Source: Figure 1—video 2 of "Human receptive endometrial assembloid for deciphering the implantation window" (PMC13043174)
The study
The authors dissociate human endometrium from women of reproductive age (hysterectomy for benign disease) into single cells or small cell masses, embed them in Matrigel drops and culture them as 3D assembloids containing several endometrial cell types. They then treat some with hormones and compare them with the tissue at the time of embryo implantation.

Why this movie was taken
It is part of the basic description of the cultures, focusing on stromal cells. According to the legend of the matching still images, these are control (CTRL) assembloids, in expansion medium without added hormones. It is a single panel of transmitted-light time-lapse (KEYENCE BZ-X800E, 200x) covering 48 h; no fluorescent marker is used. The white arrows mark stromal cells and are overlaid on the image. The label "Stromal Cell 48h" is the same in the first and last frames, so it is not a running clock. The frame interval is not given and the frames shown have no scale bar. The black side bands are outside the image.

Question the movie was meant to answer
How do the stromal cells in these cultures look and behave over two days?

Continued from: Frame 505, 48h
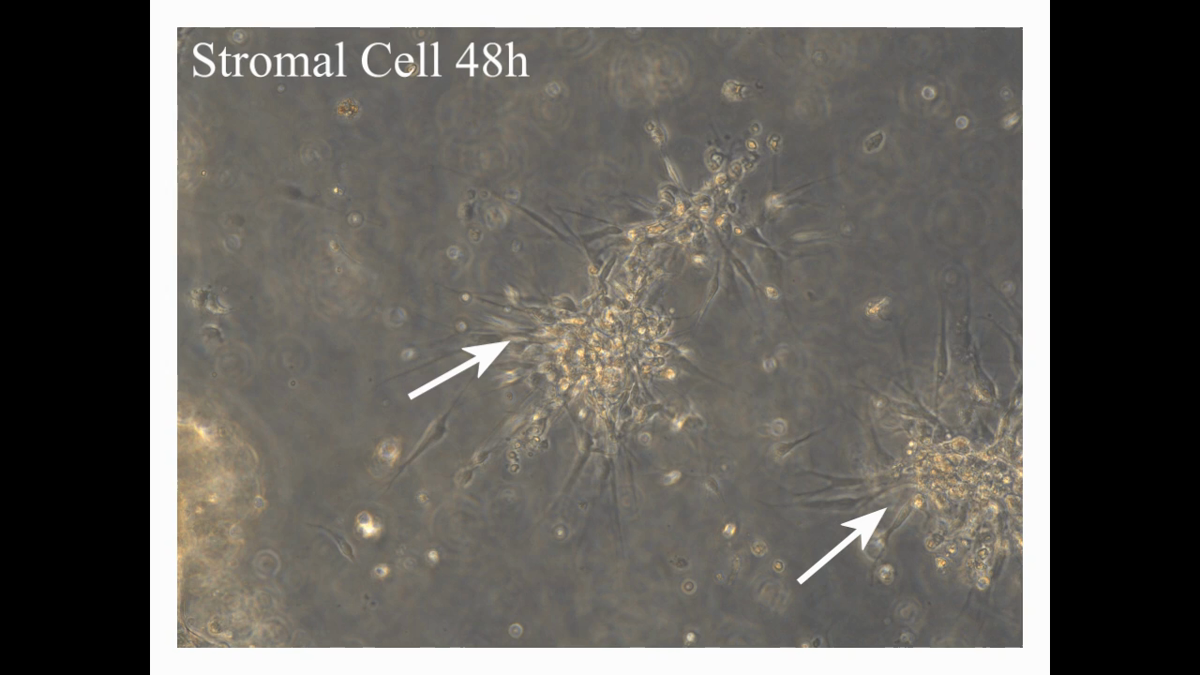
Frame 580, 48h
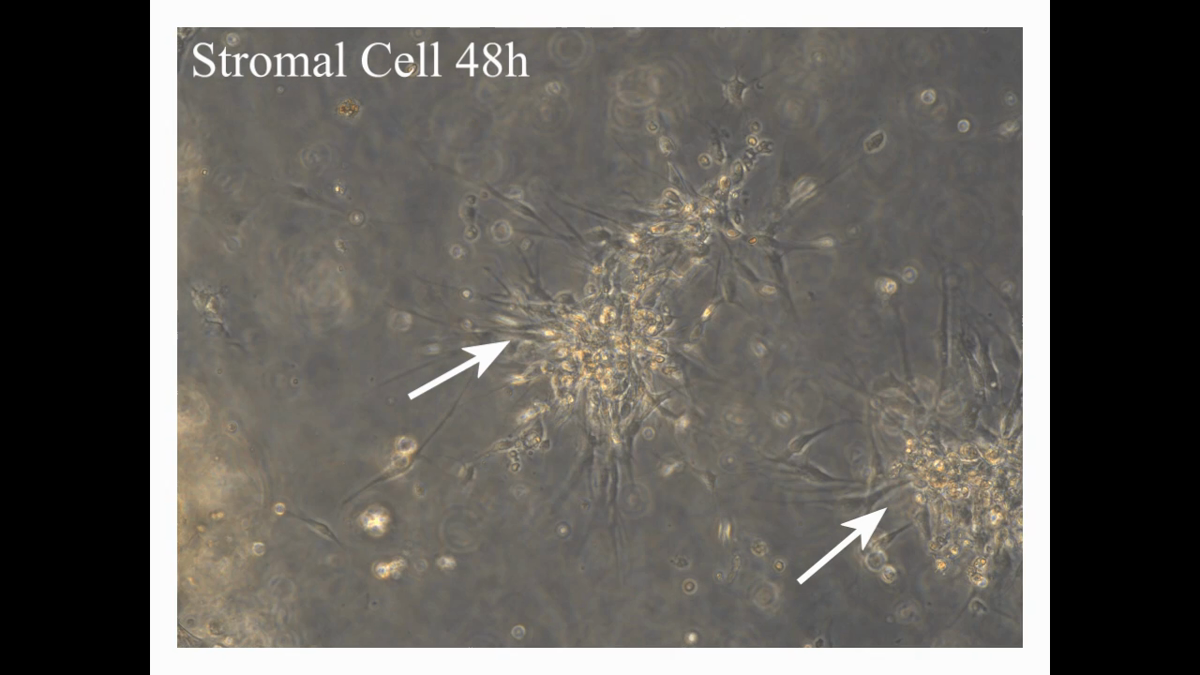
The stromal cells are now migrating outward while the gel around them moves the other way. The leading spindle cell below the upper arrow has resumed translocation: its body lies well farther from the central cluster, with a tapered leading tip and a long, thin process stretching back toward the cluster. Meanwhile round, unspread cells on opposite sides of the central cluster have come about 5% closer together. Motion from both sides rules out simple drift, so stromal processes are probably pulling the matrix inward, with these cells carried along. Active crawling of the round cells remains possible, and much of the shift falls in one jump between images, so its rate is uncertain.

The spindle now lies against two round cells. A second, defocused ring already overlapped the first before the spindle arrived, so two neighbours at different depths fit better than a division.

The isolated spindle near the left-edge body has shifted toward it and extends a process toward a small round cell, while a compact cell above the looser group has become star-shaped, so singles are still spreading. The lower-arrow fan reaches farther out. The bridge looks broader, though focus contributes. The bright lobed body stays multi-lobed without separating.

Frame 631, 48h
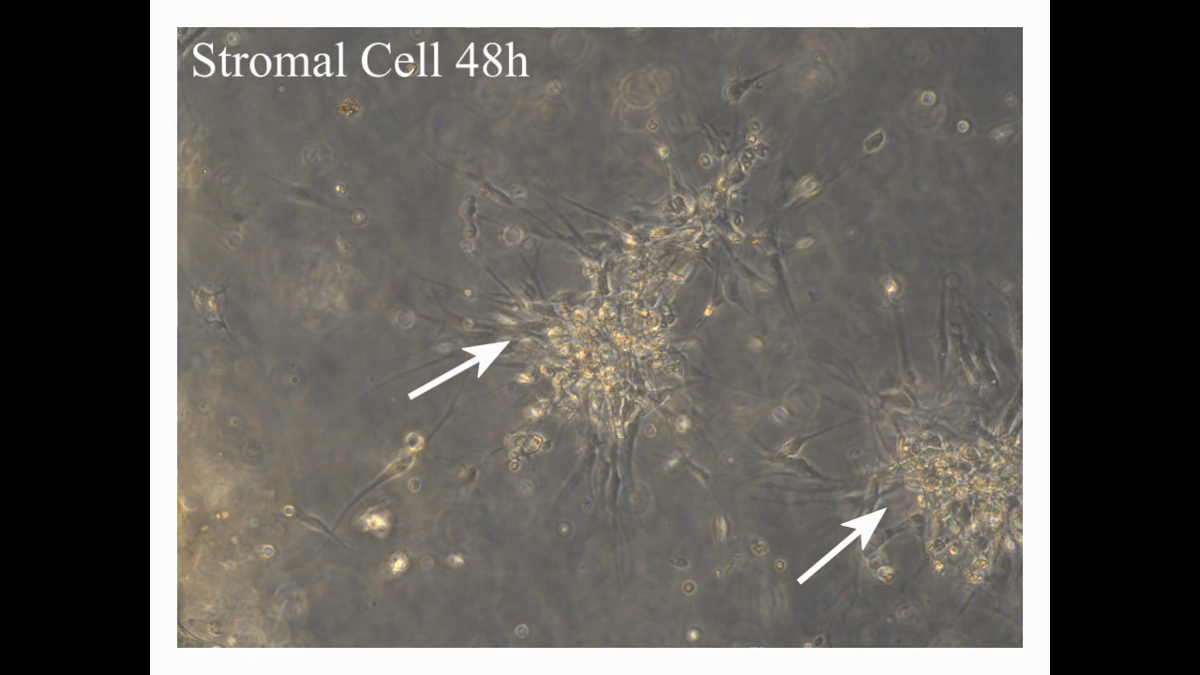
The stromal cells are now bridging gel between migrants that started apart. The leading spindle cell below the upper arrow has extended its tapered tip until it meets, or nearly meets, the isolated spindle beside the left-edge body. Both are sharp together, which favours a real encounter, but adhesion cannot be seen. Its thick body has also shifted outward, away from the two round cells at its rear, while its long trailing process persists. The two round cells stay side by side and both move toward the central cluster, opposite to the spindle, as expected if they sit in gel that is being pulled inward. Round cells across the central cluster come another 2–3% closer.

The star-shaped cell above the looser group has narrowed to a body with one dominant tapered process, probably choosing one front after probing in several directions. Thick spindles remain on the central cluster's far side, and the cores and bridge hold, so the pull shows in the surrounding gel and not as gathering of the clusters.

The bright lobed cell has become flatter and more ragged without yielding daughters, which fits blebbing or degeneration better than division. The left-edge body is too hazy to judge growth.

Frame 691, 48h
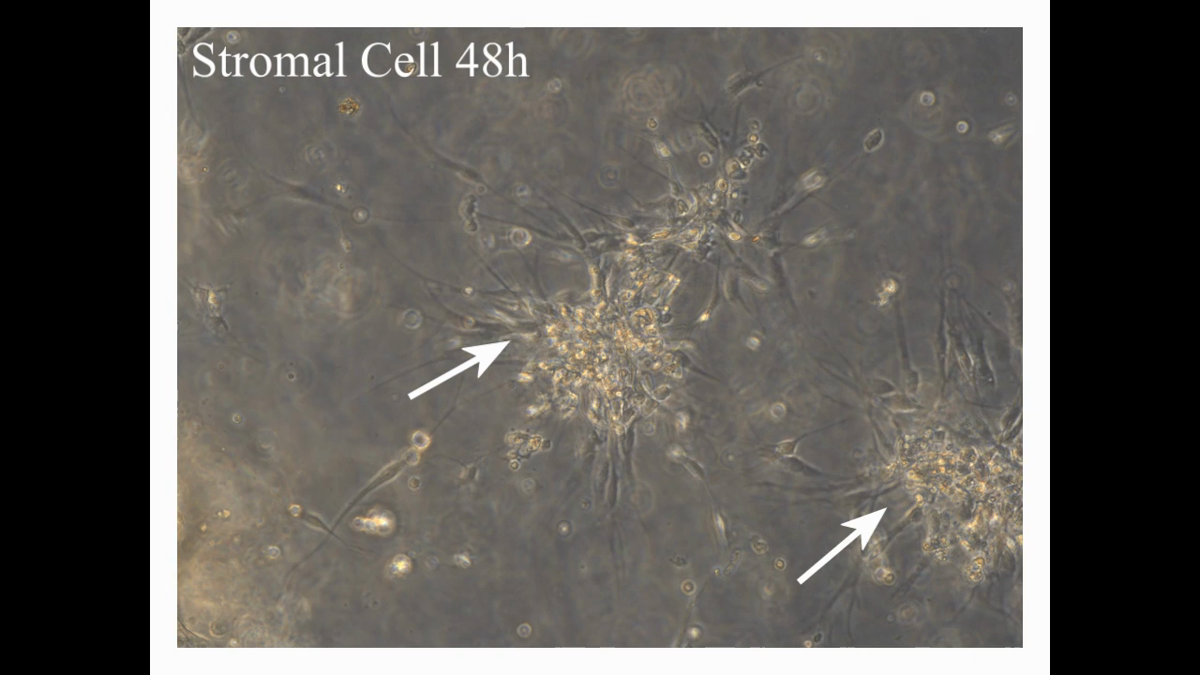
The leading stromal spindle is now probing past its neighbour instead of stopping there. Its thin tip crosses the isolated spindle beside the left-edge body and seems to continue beyond it, making an X. Neither cell recoils or turns away, so there is no sign here of contact inhibition of locomotion; they may pass at slightly different depths or adhere lightly. The spindle's body has slimmed but hardly moved, and its trailing process still runs back toward the central cluster, so the front is extending while the rear stays anchored.

Elongated cells between the upper arrow and the looser group are more clearly spindle-shaped, and parallel spindles stand out above the lower-arrow cluster. Round cells on opposite sides of the central cluster come about 2% closer again, so the probable inward pull on the gel continues while the cores and bridge still show no gathering.

The bright lobed cell pushes out a new blunt lobe toward the crossing without separating. This further favours blebbing, possibly with degeneration, over division.

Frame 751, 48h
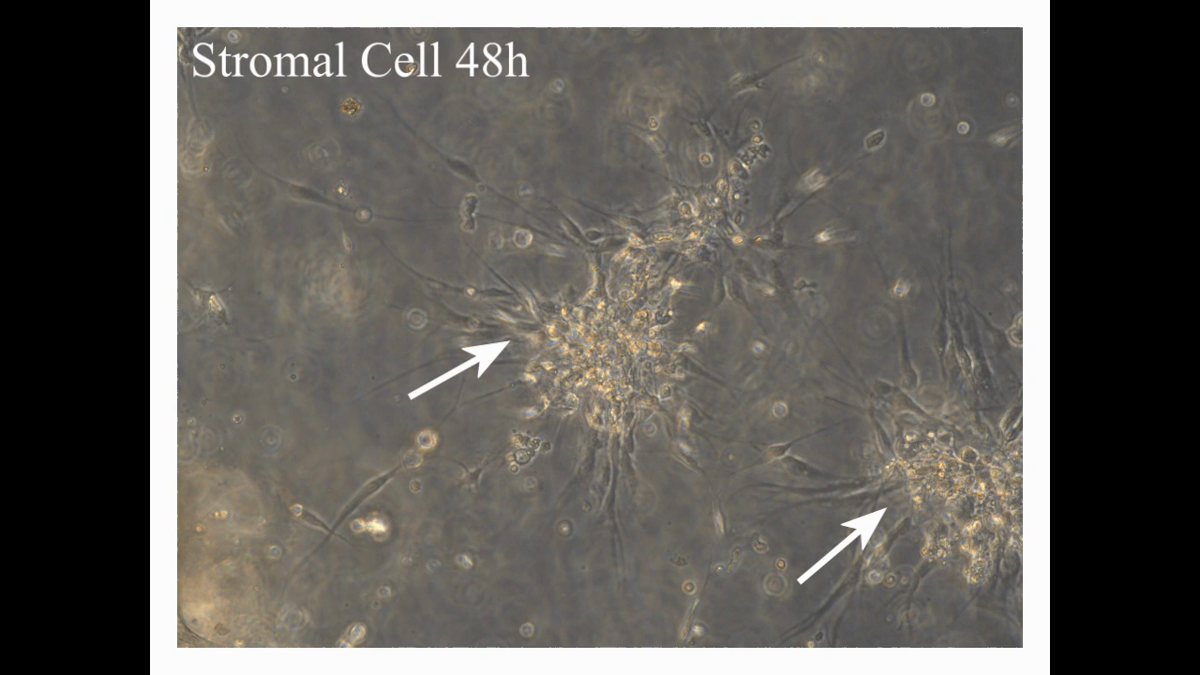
The leading stromal spindle is holding its front while its body catches up. Its tip still crosses the isolated spindle beside the left-edge body and continues beyond it, and its swollen midsection sits slightly nearer the crossing, with the trailing process still attached. This suggests that the front adhesions held and contraction moved the cell's contents forward. Neither cell recoils, although the neighbour's process past the crossing is now fainter, from retraction or defocus.

A compact cell beside the central cluster has become star-shaped, so late spreading continues. The central cluster's far-side bundle and the lower-arrow fan look thicker and longer, partly from sharper focus. The bridge and cores persist.

A bright round cell below the lobed one became a rod-like, multi-bodied shape, then left that spot; a bright body farther down may be the same cell. Amoeboid movement or drift of a loose clump is possible.

The left-edge body and its lower neighbour now show separate rounded margins, which argues against fusion.

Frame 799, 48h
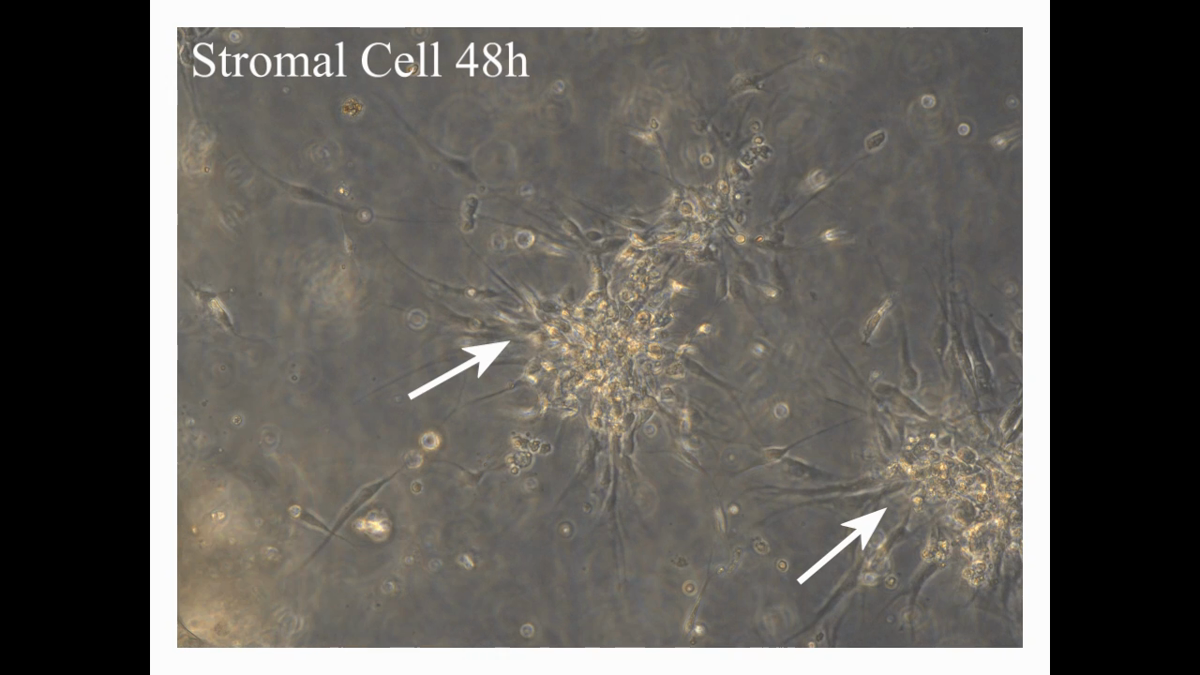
The stromal network largely holds its shape now, while a few isolated cells still reshape. The leading spindle still crosses its neighbour beside the left-edge body, with both bodies almost in place. This persistence favours tolerated overlap or light adhesion over rapid recoil, though depth remains unresolved. The bridge, cores and radiating spindles also hold. Since the start, round cells on opposite sides of the central cluster have come about 15% closer, with little added in this interval. Control stroma has thus spread and migrated outward while probably tightening the gel around it, as endometrial stromal cells contract collagen gels in other work [PMC7460043].

The isolated cell near the left edge has lengthened and shows a thin process, probably renewed polarity. Near the lower-arrow cluster's upper side, the restless cell has changed from round to a bright, elongated shape and shifted slightly, so it is still active. The bright body that may have come from the rod-like clump has also left view, leaving movement, drift and defocus possible.

All of this appears between two images; the stillness before and after is a held image, so it does not establish migration arrest.

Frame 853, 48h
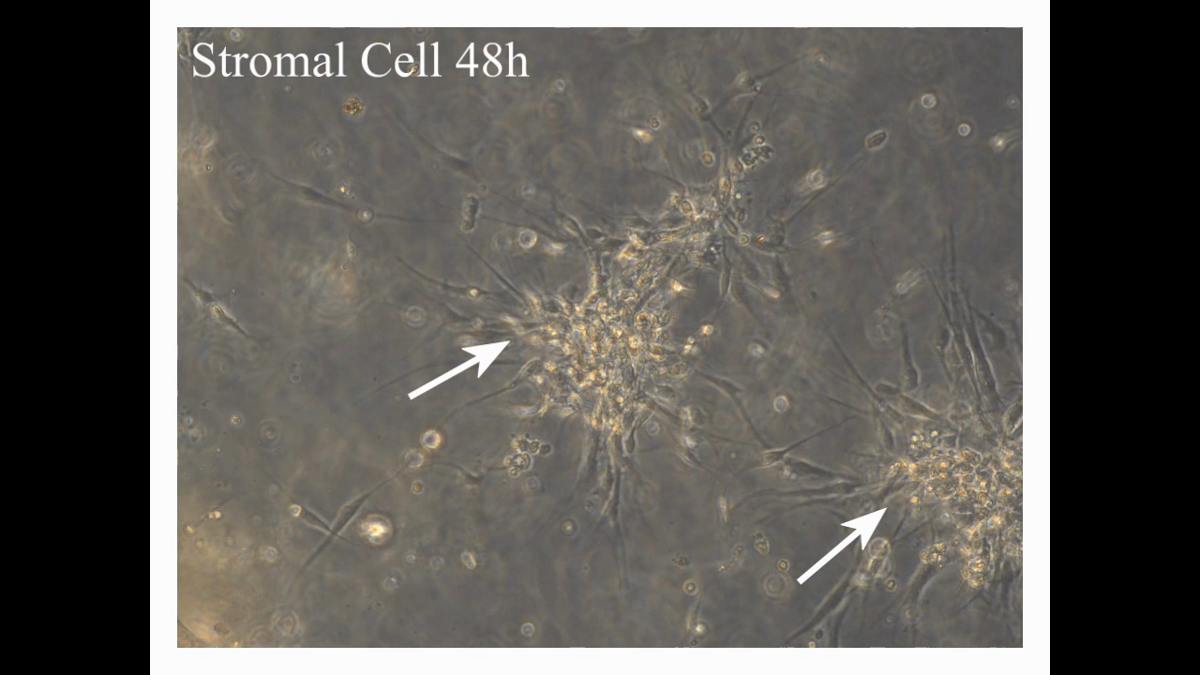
The stromal cells are now reaching across the gap between the central and lower-arrow clusters. A spindle leaving the central cluster points a tapered process at an elongated cell beside the lower-arrow fan and nearly meets it. This is probably how separate clusters begin to network, though junctions cannot be seen and sharper focus helps. The cores still do not gather.

The leading spindle's thin tip extends farther past the crossing, while its body barely moves and its trailing process can be followed almost to the central cluster. Its neighbour's process is clear again beyond the crossing, so the earlier fading was probably defocus. The isolated cell near the left edge becomes slimmer and longer, with a distinct process.

The bright lobed cell draws into a rounder shape without daughters, again fitting blebbing or degeneration. The bright elongated cell above the lower-arrow cluster is no longer there; a hazy one farther out may be the same cell.

The last part looks like a held image, so it cannot show that migration stops.

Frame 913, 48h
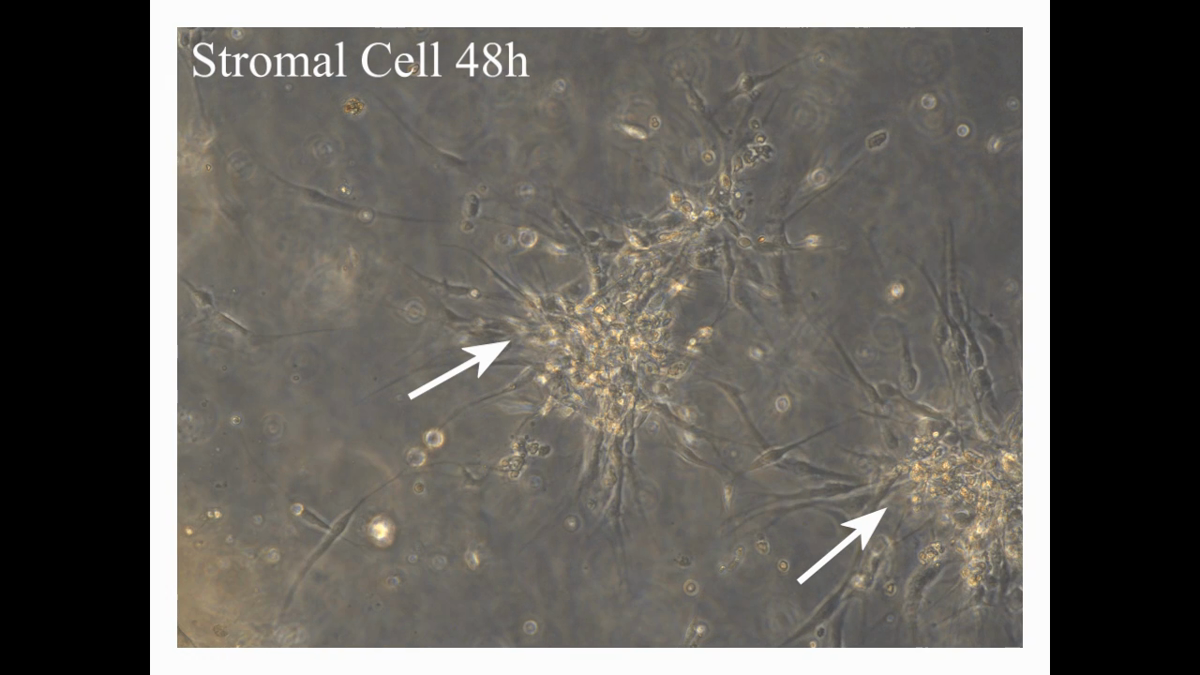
The stromal cells are still extending and shifting cell contents into established processes. The isolated cell near the left edge now sends a long, very thin process toward the central cluster. Because its body hardly moves, this is probably fresh probing, or an existing process coming into focus, more than translocation. The leading spindle looks thicker beyond its crossing with the neighbour, as if cytoplasm is moving past the contact. That continued passage weakens the idea of a firm adhesion there.

On the upper side of the lower-arrow cluster, the parallel spindles carry thicker bodies along their length, consistent with cells advancing on shared tracks. Above them, the hazy elongated cell first shortens to a teardrop and then becomes a bright round body, so it has rounded up again. The near-contact between the central and lower-arrow clusters, the bridge and the cores persist without gathering.

The bright lobed cell stays round without daughters. The changes come in two steps, each followed by a held image.

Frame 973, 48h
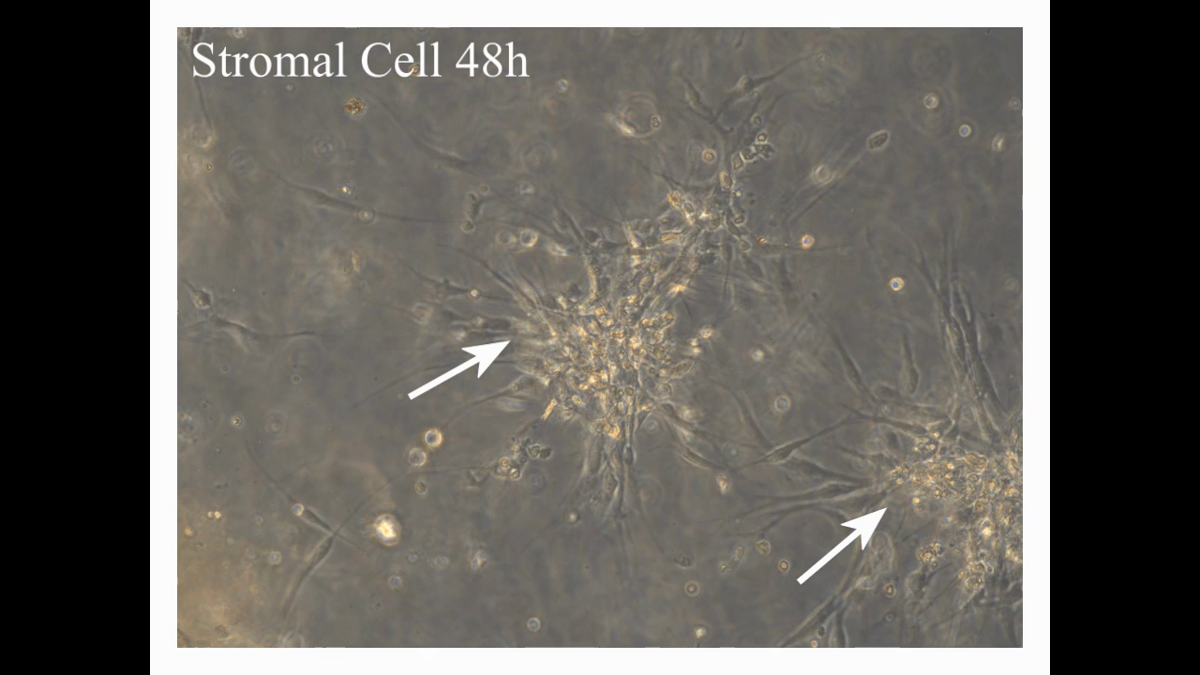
The leading stromal spindle has now carried its body past its neighbour. Its thickest part lies beyond the crossing, while only a thin process runs back toward the central cluster. Its contents have passed the contact, so any adhesion there must be weak or the two cells lie at different depths. The neighbour meanwhile extends a much longer thin process away from the left-edge body, so contact has not stopped it probing.

The isolated cell near the left edge now has its body farther along the process it sent toward the central cluster. This suggests that the earlier process was a true leading front, used for anchoring and pulling, and not only exploration.

The spindle reaching from the central cluster toward the lower-arrow fan persists at its near-contact, and the bridge and cores hold without gathering. An elongated cell beside the looser group has rounded, perhaps by detaching, though a depth change could look similar. The bright formerly lobed cell yields no daughters.

The changes come in early steps; the stillness afterward may again be a held image.

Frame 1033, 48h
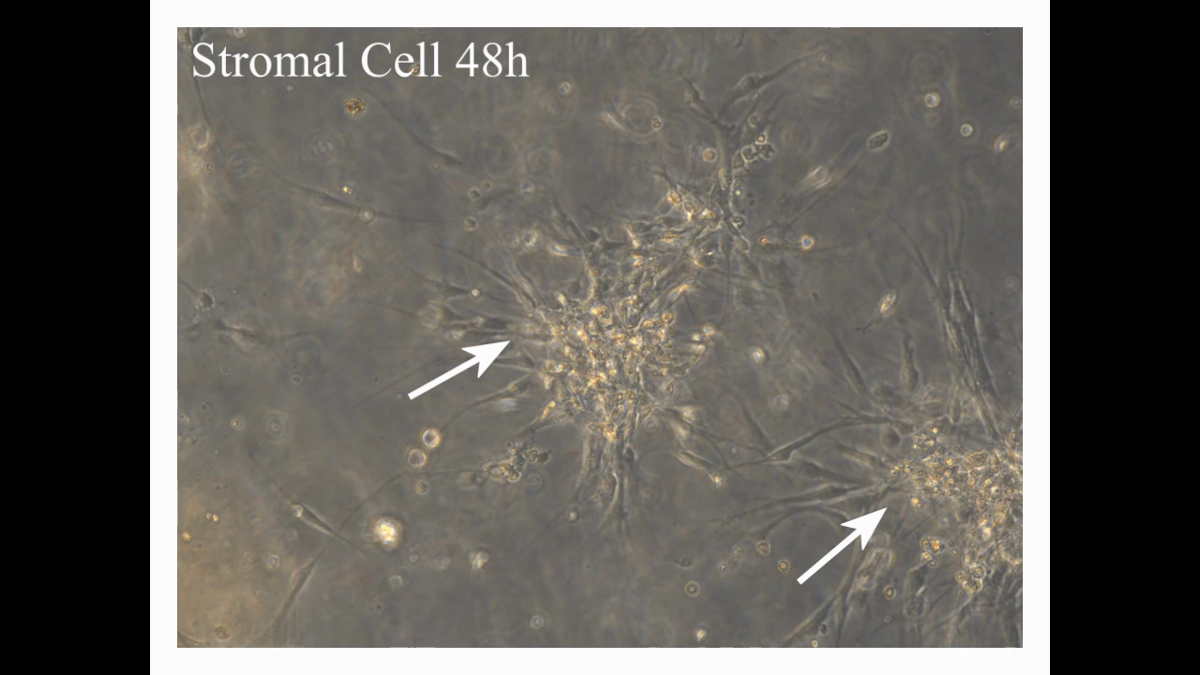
A few isolated cells keep changing shape while the stromal network holds. The bright round cell above the lower-arrow cluster has become a teardrop, with a thin tail that ends in a small fork pointing back toward that cluster. This cell has alternated between round and drawn-out shapes since the first hours without settling, so its rounding is reversible and need not mean death; it may be an amoeboid or blebbing cell, perhaps a leukocyte, and not a stromal cell finally spreading. Beside the looser group, the cell that rounded up stays round on its thin process, while its hazy neighbour elongates, so the two behave independently.

The leading spindle's thick body lies farther beyond its crossing with the neighbour, leaving only a thin process there, which further supports passage without firm adhesion. That process now curves to join a fine strand from the small clump beside the central cluster, though overlap could look the same. The spindle from the central cluster and the process from the lower-arrow fan still nearly meet, a persistent near-contact without clear gathering of the clusters.

The isolated cell near the left edge has a shorter, blurred process; retraction and defocus cannot be separated.

